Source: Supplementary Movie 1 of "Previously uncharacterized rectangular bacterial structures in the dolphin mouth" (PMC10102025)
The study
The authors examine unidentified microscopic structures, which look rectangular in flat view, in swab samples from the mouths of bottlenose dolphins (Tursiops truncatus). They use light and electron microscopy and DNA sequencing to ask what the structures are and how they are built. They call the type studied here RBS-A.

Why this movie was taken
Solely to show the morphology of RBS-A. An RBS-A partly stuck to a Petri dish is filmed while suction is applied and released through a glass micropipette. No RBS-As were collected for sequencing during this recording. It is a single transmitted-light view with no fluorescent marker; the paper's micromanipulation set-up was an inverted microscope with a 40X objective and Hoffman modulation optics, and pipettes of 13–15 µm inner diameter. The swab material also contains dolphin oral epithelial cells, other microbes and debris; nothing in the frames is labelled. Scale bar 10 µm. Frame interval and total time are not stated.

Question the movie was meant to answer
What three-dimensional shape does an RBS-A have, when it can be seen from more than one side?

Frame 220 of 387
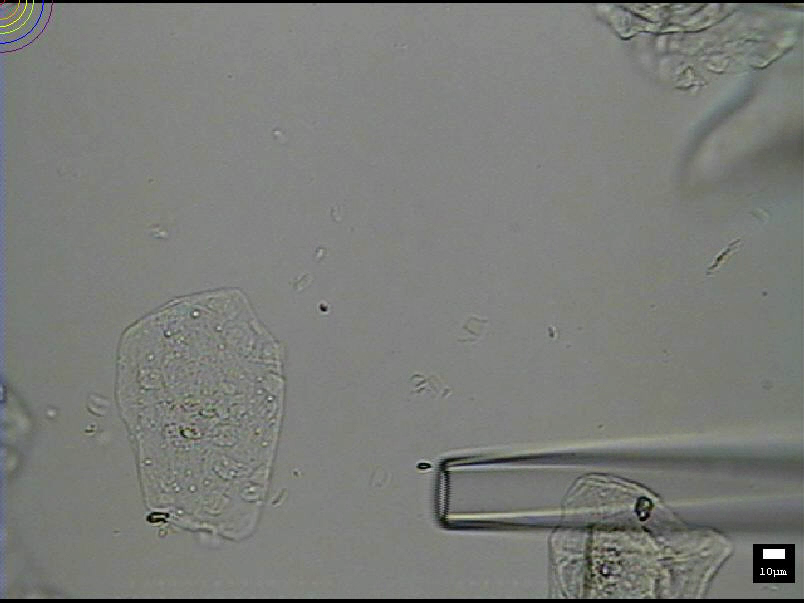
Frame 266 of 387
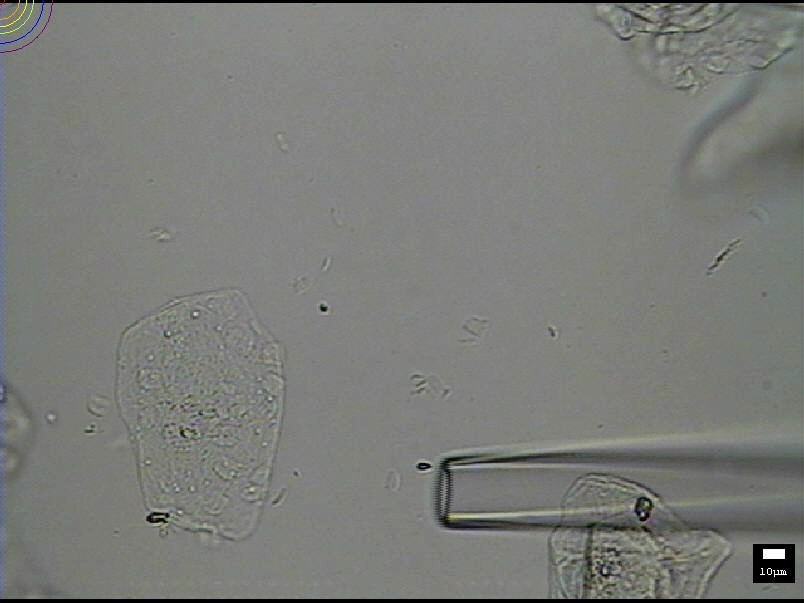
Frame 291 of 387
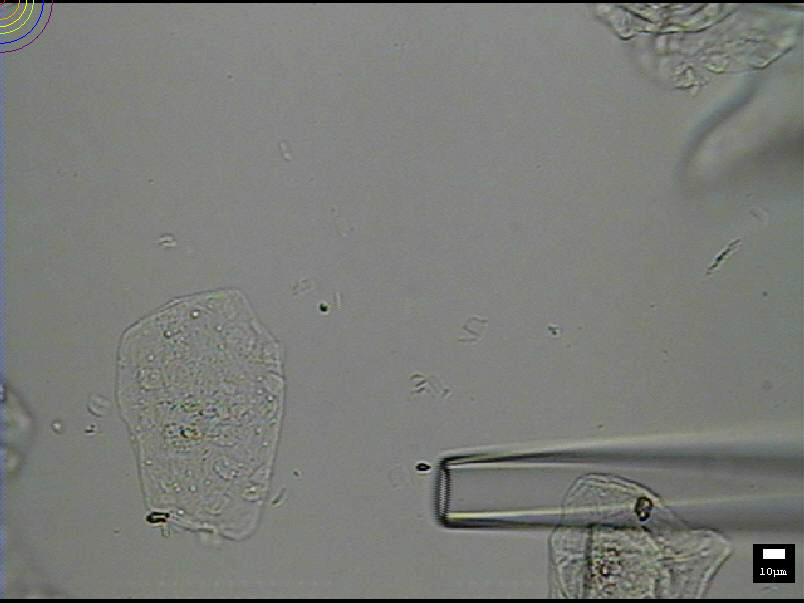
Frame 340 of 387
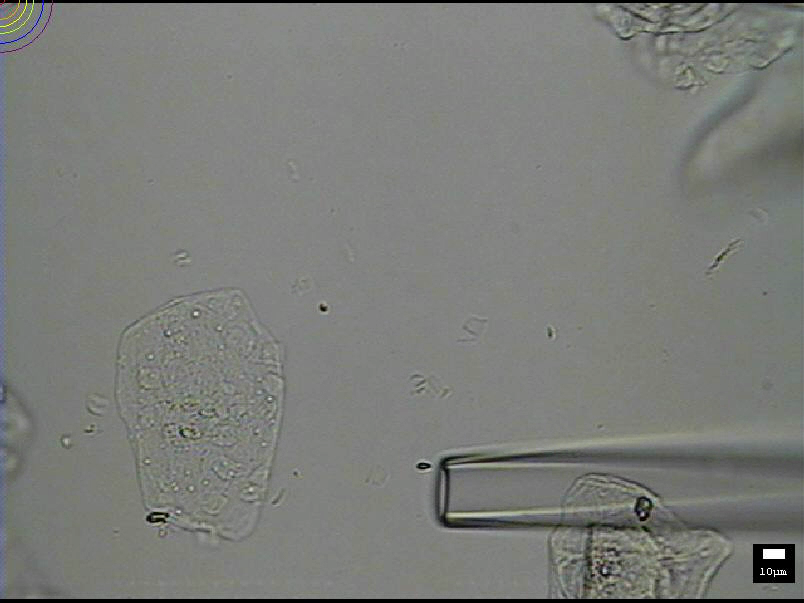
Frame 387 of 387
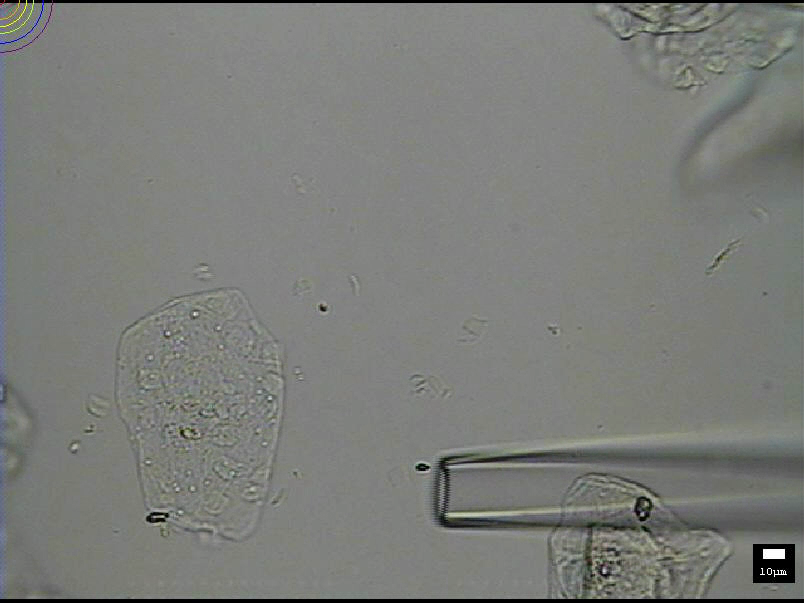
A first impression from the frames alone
RBS-A behaves as a thin plate hinged along one margin and turned over from face to face. Seen in the full-rate notes: the body is broad and faint on the mouth side, a narrow dark line at frame 324, then broad and faint on the far side, keeping most of its length of about 12 µm around a fixed margin. The same order appears at 45-50 and 122-145. Inference: two wide faces joined by a thin edge, so a flat rectangle and not a rod or cylinder. Identity as RBS-A is inferred from its position and response, and the rectangular outline is not secure.

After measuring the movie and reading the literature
A dolphin-mouth microbe flips like a hinged plate
One microbial structure stuck to the dish swings from side to side as the suction changes, showing a broad face, a thin edge and then a broad face again, so it looks like a flat slab rather than a rod or cylinder, which is what the authors made the movie to show.

The movie asks what an RBS-A looks like from more than one side. One body in front of the pipette answers: it swings across a nearly fixed line and looks broad, then thin, then broad. It changes sides in 4 of 4 crossings; the thin intermediate is caught in 2 of 4.

First, what could not be shown. A true turn-over predicts that the two broad views are mirror images. With debris masked, same-side controls matched (0.87, 0.73), but across sides mirrored, plain and rotated views fitted about equally. Turn-over is therefore inferred from the swap of sides. Thickness is below what this optic resolves.

The first reader's event is real. At 316-322 the body is a broad faint outline on the pipette side; at 324 a narrow dark bar; from 326 a broad faint outline on the far side. The free edge travels from about +8 to -9 µm at nominal scale. Fringe-to-fringe width is about 5 µm upright and 8-9 µm broad, and contrast is highest upright, as expected for an upright slab. The slower turn at 122-146 holds the upright pose for several frames. Frames 45-50 are only a partial swing.

Some measurements weaken the clean hinge. The margin's dark ridge shifts from +0.5 to between -1.4 and -2.0 µm, so it is fixed only to about 2 µm. Length depends on method: by threshold it is 10-12 µm upright and 9-11 µm in the better-detected broad poses; by half-maximum, upright poses are about 20% shorter than some pipette-side poses and longer than the far-side ones. Neither approaches the collapse to a spot that a rod stood on end would give, and a rolling cylinder would not change width. In frames 7-45 the body straddles the line.

The video is interlaced; 321 and 322 are near-duplicates and 323 mixes two poses, so the fast flip has about four real samples. The pipette bore measures 20-22 µm against the stated 13-15 µm, so absolute sizes are doubtful.

In substance the paper already has this. It says RBSs resemble rectangular prisms and are not cylindrical, citing this movie; the caption says a partly stuck RBS-A fluttered on its side; tomography gives a periphery about 0.5 µm thick and an inferred body of 0.6-1.7 µm. The other two movies cannot test motion. Added here is only a trace for one body; attachment by one margin in RBS-As generally is untested.

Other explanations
1. Tilting rod (about 3%). For: half-maximum length falls about 20% between some broad and upright poses. Against: a rod stood up should shrink to a spot; instead the upright pose stays about 7-12 µm long and is the narrowest.
2. Rolling rod or cylinder (about 1%). For: lateral displacement. Against: it would keep one width and contrast.
3. Sideways slide plus focus change (about 4%). For: margin steady only to about 2 µm; faintness could be defocus; upright frame missing in 2 of 4 crossings. Against: ordered sequence in 2 of 4, and a shared region between both faces.
4. Interlace or duplicate artefact (<1%). For: 323 combed, 321/322 duplicated. Against: 136-140 holds the upright pose for several largely uncombed frames.
5. Flexible flap or epithelial scrap rather than an RBS-A (about 4%). For: unlabelled, larger than typical at nominal scale. Against: stiff outline, and the caption.
6. A plate that rocks or peels to each side without showing its opposite face (not excluded; the mirror test is inconclusive).

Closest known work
PMC10102025 (source paper, opened by passage searches): same body, same movie, same conclusion. Left as new: only the frame-by-frame trace of position and width, an approximate hinge and the count of crossings.
PMC9395523 (nearest other paper, opened by passage searches): Alysiella palisades stand upright on epithelium; Simonsiella and Conchiformibius cells attach by both poles and are crescent-shaped. Also multicellular, longitudinally dividing mouth bacteria; different organisms, no flipping under suction in the passages read.
PMC3084702 (not opened; search result only): ultrathin square Haloquadratum cells by AFM; an archaeon, different method.

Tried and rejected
Global threshold segmentation: unstable in faint poses; replaced by an axis-aligned kymograph. First averaged extents and mirror test: spoiled by static debris in the window; rerun with debris masked. Masked mirror test: same-side controls worked, cross-side result inconclusive, so it neither supports nor excludes turn-over. Length by half-maximum disagrees with length by threshold; both are reported. Faint poses are under-segmented in both. Thickness from the dark line: at the optical limit, not used. Other particles in the field were viewed but not tracked as plate controls.

